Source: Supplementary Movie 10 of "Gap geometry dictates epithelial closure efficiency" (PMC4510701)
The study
The authors grow confluent sheets of MDCK cells (dog kidney epithelium) around silicone (PDMS) stencils of chosen shapes on a fibronectin-coated surface. Lifting the stencil leaves a damage-free, cell-free gap, whose edge is filmed. They also build a mathematical model of the tissue.

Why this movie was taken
It sets one experiment beside a simulation. Left: live phase contrast of the cell sheet around a gap; no fluorescent marker is seen, and no drug treatment is stated. Right: the simulation, in which the tissue is a viscous sheet with friction on the substrate, driven by forces at its edge standing for cell crawling and actomyosin cable tension. The white area is the gap, the black line the tissue edge, and the grey triangles the computing mesh, which is redrawn to follow the edge at each time step. The starting outline is traced from an experimental image. The movie has 17 frames; frame interval and scale are not given for it, and no clock or scale bar is visible.

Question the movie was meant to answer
How do the shape and size of the gap change over time in the real tissue and in the model, and where do the two agree or differ?

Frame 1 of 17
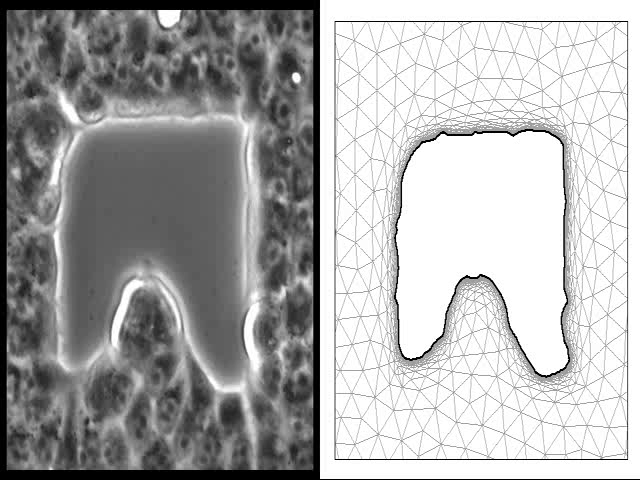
A confluent MDCK sheet surrounds a gap left by a lifted stencil, so its border cells have lost neighbours on one side without being wounded. Fibronectin on the bare floor gives their integrins a foothold. In such epithelia, border cells advance by two routes: Rac- and Arp2/3-driven lamellipodia crawl outward and tow the cells behind through cadherin junctions, while a contractile actomyosin cable, linked from cell to cell, tightens along the edge.

This gap's shape helps separate the two. Crawling should push every edge into the gap. Cable tension depends on curvature: it should draw tissue inward at the rounded corners and the ends of the two legs, but pull back the tongue of cells between them. The model tests whether these edge forces, resisted by tissue viscosity and substrate friction, reproduce closure.

At this moment the sheet still holds the stencil's imprint, with nearly straight sides and an empty floor. Bright phase halos around the tongue and parts of the sides suggest thick, steep cell margins, and I see no clear broad lamellipodia or leader cells; actin and myosin are unlabelled, so a cable cannot be confirmed. The simulated edge starts from nearly the same shape, with somewhat blunter leg ends.

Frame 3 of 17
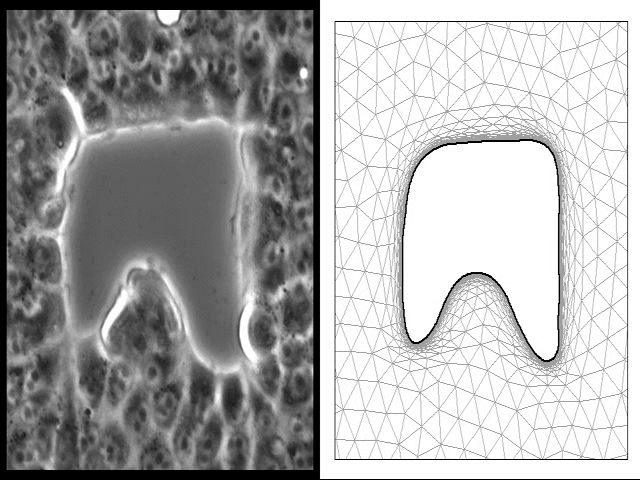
The border cells have begun closing the gap, fastest at the leg ends, as expected if a contractile edge adds inward pull to crawling where the border curves around the gap. The left leg shortens most and its end loses its bright halo, so the cells there have probably flattened as they spread. Cells beneath the right leg are elongated toward the opening, consistent with being towed.

Small dark, ruffle-like marks appear just ahead of the margin on the far edge and both sides, an early sign that cells there are putting out short lamellipodia, although the long sides move in only modestly.

The tongue is the more telling place: cable tension should pull it back, yet its tip creeps forward by about 3% of the gap's length, with a thin, flattened margin, probably a small lamellipodium. Crawling therefore seems to outweigh tension there.

The model gives the same ranking, with leg ends advancing more than the tongue tip, and its tension quickly irons out the small edge irregularities. The real left leg shortens roughly twice as far as the simulated one, and the real edge stays less regular, probably because individual cells spread unequally.

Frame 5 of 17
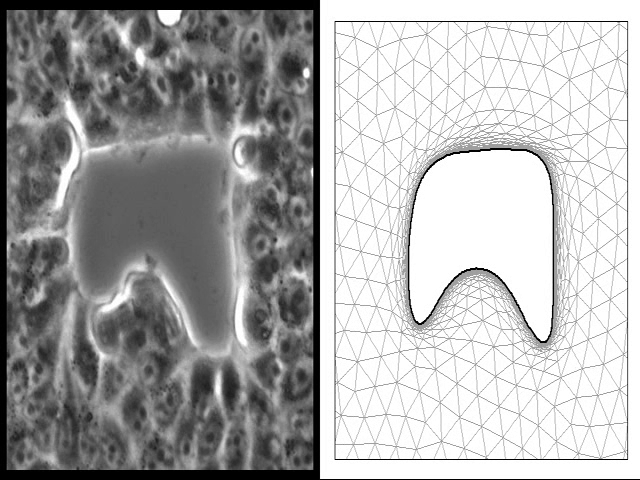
The border cells are erasing the left leg much faster than the right. The left end advances about twice as far as the right, leaving a shallow notch, and the tongue's lower left flank now abuts neighbouring cells instead of bare floor. Elongated cells behind this front suggest crawling with towing, while cable tension could help draw in the curved end.

The tongue tip has essentially stalled, keeping only a small dark protrusion, so my earlier view that crawling outweighs tension there was too strong: the two may now nearly balance, or the tip cells may be held back by their neighbours. The straight far edge advances clearly, with small dark ruffles that are probably lamellipodia. Since a straight cable gives little inward pull, crawling likely dominates there.

The model matches the right leg's shortening and the slow tongue, but its left leg stays deep and its far edge moves only about half as much. It also rounds the far corners, which the cells keep squarer.

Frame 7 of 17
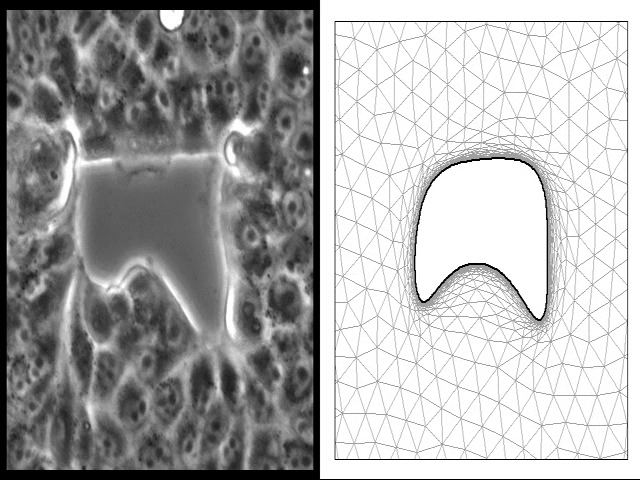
The border cells now advance mainly along the broad sides, and crawling has direct visible support. A cell on the right side throws out a broad, thin sheet with a dark, ruffled front, almost certainly a lamellipodium. The sheet then largely withdraws, but the thicker cell margin behind it ends up farther into the gap. This suggests cycles of protrusion and partial retraction rather than smooth creep. On the far edge, a thin ruffled front in the middle persists and widens, while the edge to either side stays straight and phase-bright.

The leg ends no longer lead: the far edge moves about as far. The right leg mainly narrows to a wedge as its flanks converge, with elongated cells fanning out behind its tip. The tongue tip barely moves, consistent with crawling and tension nearly balancing there.

The model does the opposite, pulling both leg ends in clearly farther than the cells do and advancing its far edge only about half as far. The real right leg is now deeper than the simulated one, so the earlier match there has been lost.

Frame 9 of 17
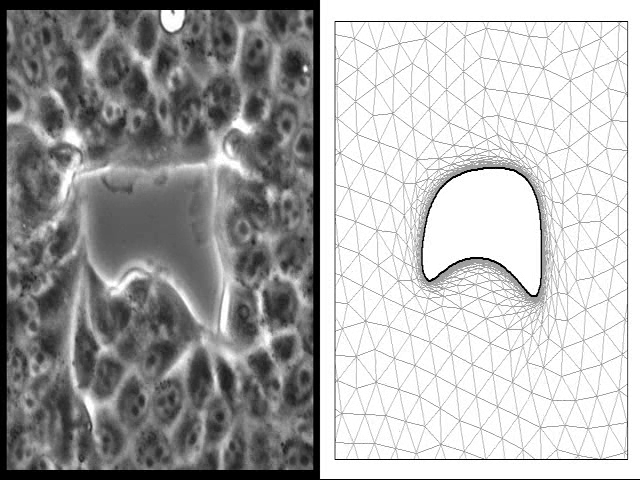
The border cells keep crawling inward, but each protrudes in its own bouts. On the far edge, the ruffled front in the middle subsides and a new one opens nearer the left corner, while the whole margin moves forward. A faint, broad thin sheet, probably another lamellipodium, reappears along the right side.

The right leg end leads again. Its cells advance while the tongue's right flank bulges toward the opposite side, so the narrow wedge seems to zip shut from its tip. Elongated cells still fan out behind it. Crawling flanks could do this alone, or a cable around the sharp tip could help. By contrast, the left notch and tongue tip hardly move, consistent with crawling still being roughly offset at the tongue by tension or by drag from neighbours.

The model now matches the far edge's advance and the left notch's depth below the tongue. But it shortens both legs, moves its tongue forward slightly and rounds the far corners, while the real cells keep a deeper right leg and nearly square corners.

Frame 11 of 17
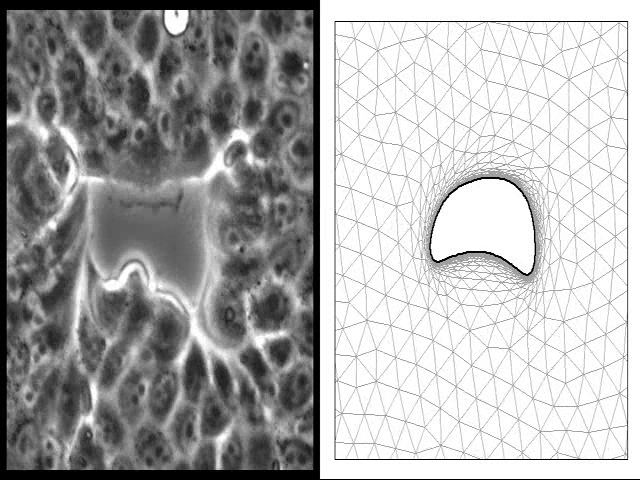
The cells around the right leg are closing it from its tip. The cell on its outer flank loses its bright, steep margin and spreads toward the tongue, so the two flanks meet along a seam behind the shortening wedge. This favours crawling flanks making contact, although a contractile cable at the tip could help.

The far-edge cells extend their widest thin sheet so far, its dark front well ahead of the thick margin. That margin bows into the gap at its middle, as expected if a lamellipodium pulls while the halo-edged corners lag.

At the tongue, one tip cell bulges into a steep, bright hump, with a groove separating it from the cells to its right. It has probably thickened or contracted rather than spread, so its small advance is not clear evidence of crawling.

The model roughly matches the right leg's advance and the modest inward movement of the sides. However, its left notch loses more than half its depth while the real one persists, and it smooths away single-cell shapes that the real edge keeps. Its gap also begins to run ahead, down to about 22% of its starting area against about 29% visible in the tissue.

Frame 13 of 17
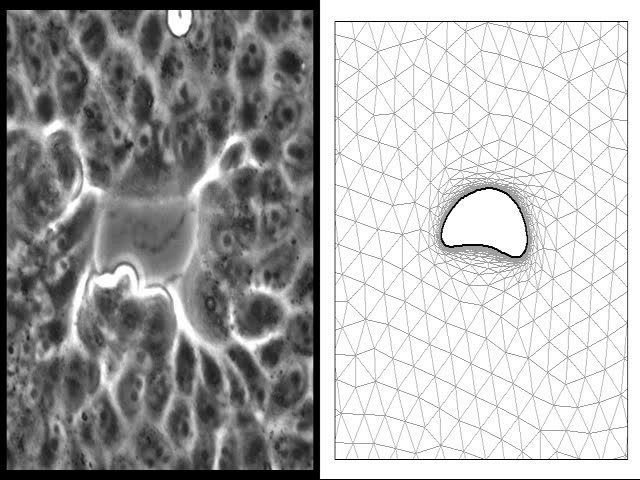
The border cells now close the gap mainly from the far edge and right side. A far-edge lamellipodium extends until its ruffled front lies more than halfway to the tongue, so much of the apparently empty floor is probably already covered. The thick margin and its corners follow, straightening the earlier bow, as expected if the attached sheet pulls the cell bodies forward.

The right leg is nearly gone. Its outer-flank cell spreads toward the tongue, and a small dark streak where the two meet may be a ruffle, though a compact dark speck lay on the floor nearby just before. The tongue cells instead gather into a compact, steep-sided cluster: its right flank shifts away from the spreading cell and its tip makes no headway. They are probably contracting or being squeezed, so balanced crawling and tension is no longer the simplest explanation for the stall.

The model also shortens the right leg and nearly flattens its lower edge, its leg ends advancing at least twice as far as its tongue, which keeps moving forward where the real tongue does not. Its gap is smaller and dome-shaped, while the cells keep a squarer one.

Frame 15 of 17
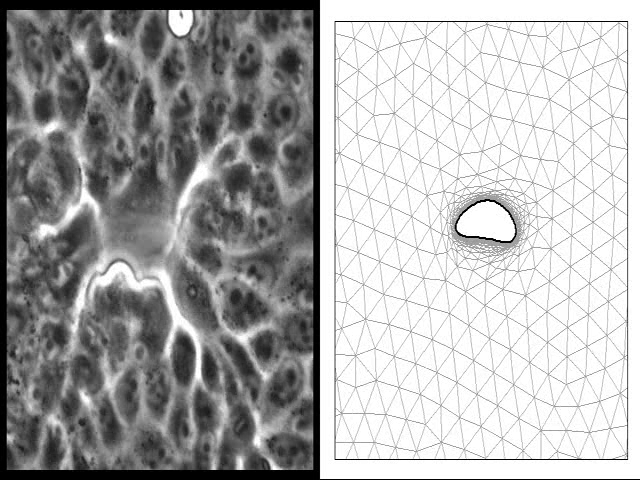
The border cells now shrink the remaining opening to about 40% of its earlier visible area, still mainly from the far edge and right side. The far-edge ruffles vanish first; the thick margin then moves toward the tongue and its halo fades, as expected if cell bodies flatten into the thin sheet ahead. That sheet may have reached its neighbours and stopped ruffling on contact, or partly withdrawn. Phase contrast cannot settle which, so how much floor remains bare is uncertain.

On the right, the outer-flank cell shifts along the tongue and narrows, while the side slants inward; a formerly rounded cell behind it loses its halo and spreads back into the sheet. The left side moves much less. The tongue tip gains only slightly and keeps its steep, bright margin, so its cells are largely being met rather than advancing.

The model now matches the opening's approximate size, with about 6% of its starting area left against about 7% visible in the tissue. Its outline is a smooth dome with a nearly straight lower side, whereas the cells leave an angular opening that narrows toward the tongue and follows its lumpy margin.

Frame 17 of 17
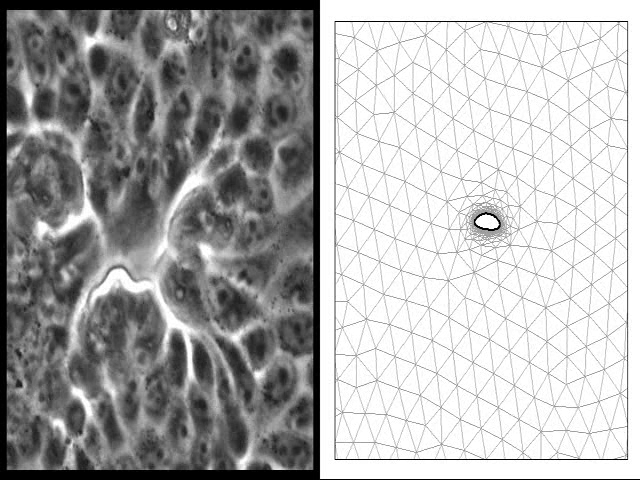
The far-edge and right-side cells almost finish the closure. The far-edge cell's body fills most of the floor that was pale before, leaving a thin pale strip against the tongue. No ruffles return; its sheet may have met its neighbours and stayed spread, but a withdrawn sheet would not ruffle either, and phase contrast cannot show whether the strip is bare.

The outer-flank cell presses inward and becomes rounder and more compact. The tongue narrows on that side and its tip backs off slightly, still steep and bright. The tongue cells are therefore probably compressed, contractile or both, and their small earlier gain was not a lasting advance. Crawling neighbours covered the floor; a cable may have helped, but remains unseen.

The model also nearly closes, leaving a small, smooth oval, and in both only about 1–2% of the starting area remains. It differs in where closure ends: its lower edge has advanced nearly a fifth of the original gap length to meet the others, whereas the real tongue has gained only about 4% and the angular remnant lies against it. The model's edge forces thus capture overall closure but not differences between individual cells.

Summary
Lifting the stencil frees border cells of an MDCK sheet to move onto fibronectin. In such epithelia, lamellipodia crawl and tow the cells behind, while a contractile actomyosin cable can tighten the edge; around notched gaps, lamellipodia are commoner where tissue bulges into the gap (PMC12527913). Frame interval is unknown, so times are frame numbers.

In frames 1–5 the cells shortened both legs of the gap, the left faster, leaving a shallow notch there. From frame 3, small dark ruffles appeared on the far edge and sides; in frame 6 a right-side cell threw out a broad sheet that had largely withdrawn by frame 7. Frames 9–13 showed thin sheets running ahead of thick margins, which then followed, while flanking cells zipped the right leg shut. The tongue cells stalled and gathered into a steep cluster. By frame 17 the far-edge and right-side cells had nearly covered the floor, leaving a pale strip beside the tongue.

Crawling therefore has direct visible support. Cable tension remains possible, especially at curved ends, but was not labelled.

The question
The movie answers this clearly for visible size and overall shape, partly for mechanism. As fractions of starting area, the gaps agree within about three points through frame 9 (about one third left). The model then runs ahead in frames 11–14 (13% against about 17% at frame 13), and the two meet again at frames 15–17, with 1–2% left at the end. Both lose their legs and become compact.

They differ locally. The real left leg shortens first (frames 3–5), and the right leg stays deeper than the simulated one in frames 7–9. The cells keep square corners where the model makes a dome (frame 13). The real far edge travels nearly half the original gap length and the tongue about 4%; in the model these are about a third and nearly a fifth. Thin sheets make the true bare area uncertain late on.

The authors' companion simulations help here: crawling alone keeps square corners but drives the tongue forward, while cable tension alone rounds the gap and pulls the tongue back. The tissue combines square corners with a stalled tongue, so neither limit fits it. One gap, with unknown parameter fitting, cannot give their relative strength.

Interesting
First, the tongue cells become compact and steep-sided while their neighbours spread (frames 11–17). They may be contractile, weakly attached or squeezed. In a companion movie a similar tongue crawled forward after the cable was cut on both flanks, so restraint by flanking tension is plausible. The shape change is clear, the cause uncertain. Traction-force microscopy with myosin and paxillin reporters, or the same cuts made here, could distinguish these.

Second, the far-edge sheet runs well ahead of the thick margin, and its ruffles vanish before the margin fills in (frames 11–17). This could be contact inhibition of protrusion as the sheet meets its neighbours, or withdrawal; I am only moderately confident. A membrane label with a Rac activity sensor, in mosaic sheets, would show whether contact precedes the loss of ruffling.

Third, cells behind the former right leg stay elongated and fanned toward it, even after it closes (frames 5–17). They may be carrying tension through their junctions, though crowding could also align them; I am moderately sure of the pattern only. Laser cuts across those cells, or reducing α-catenin, would test whether tension maintains their shape.

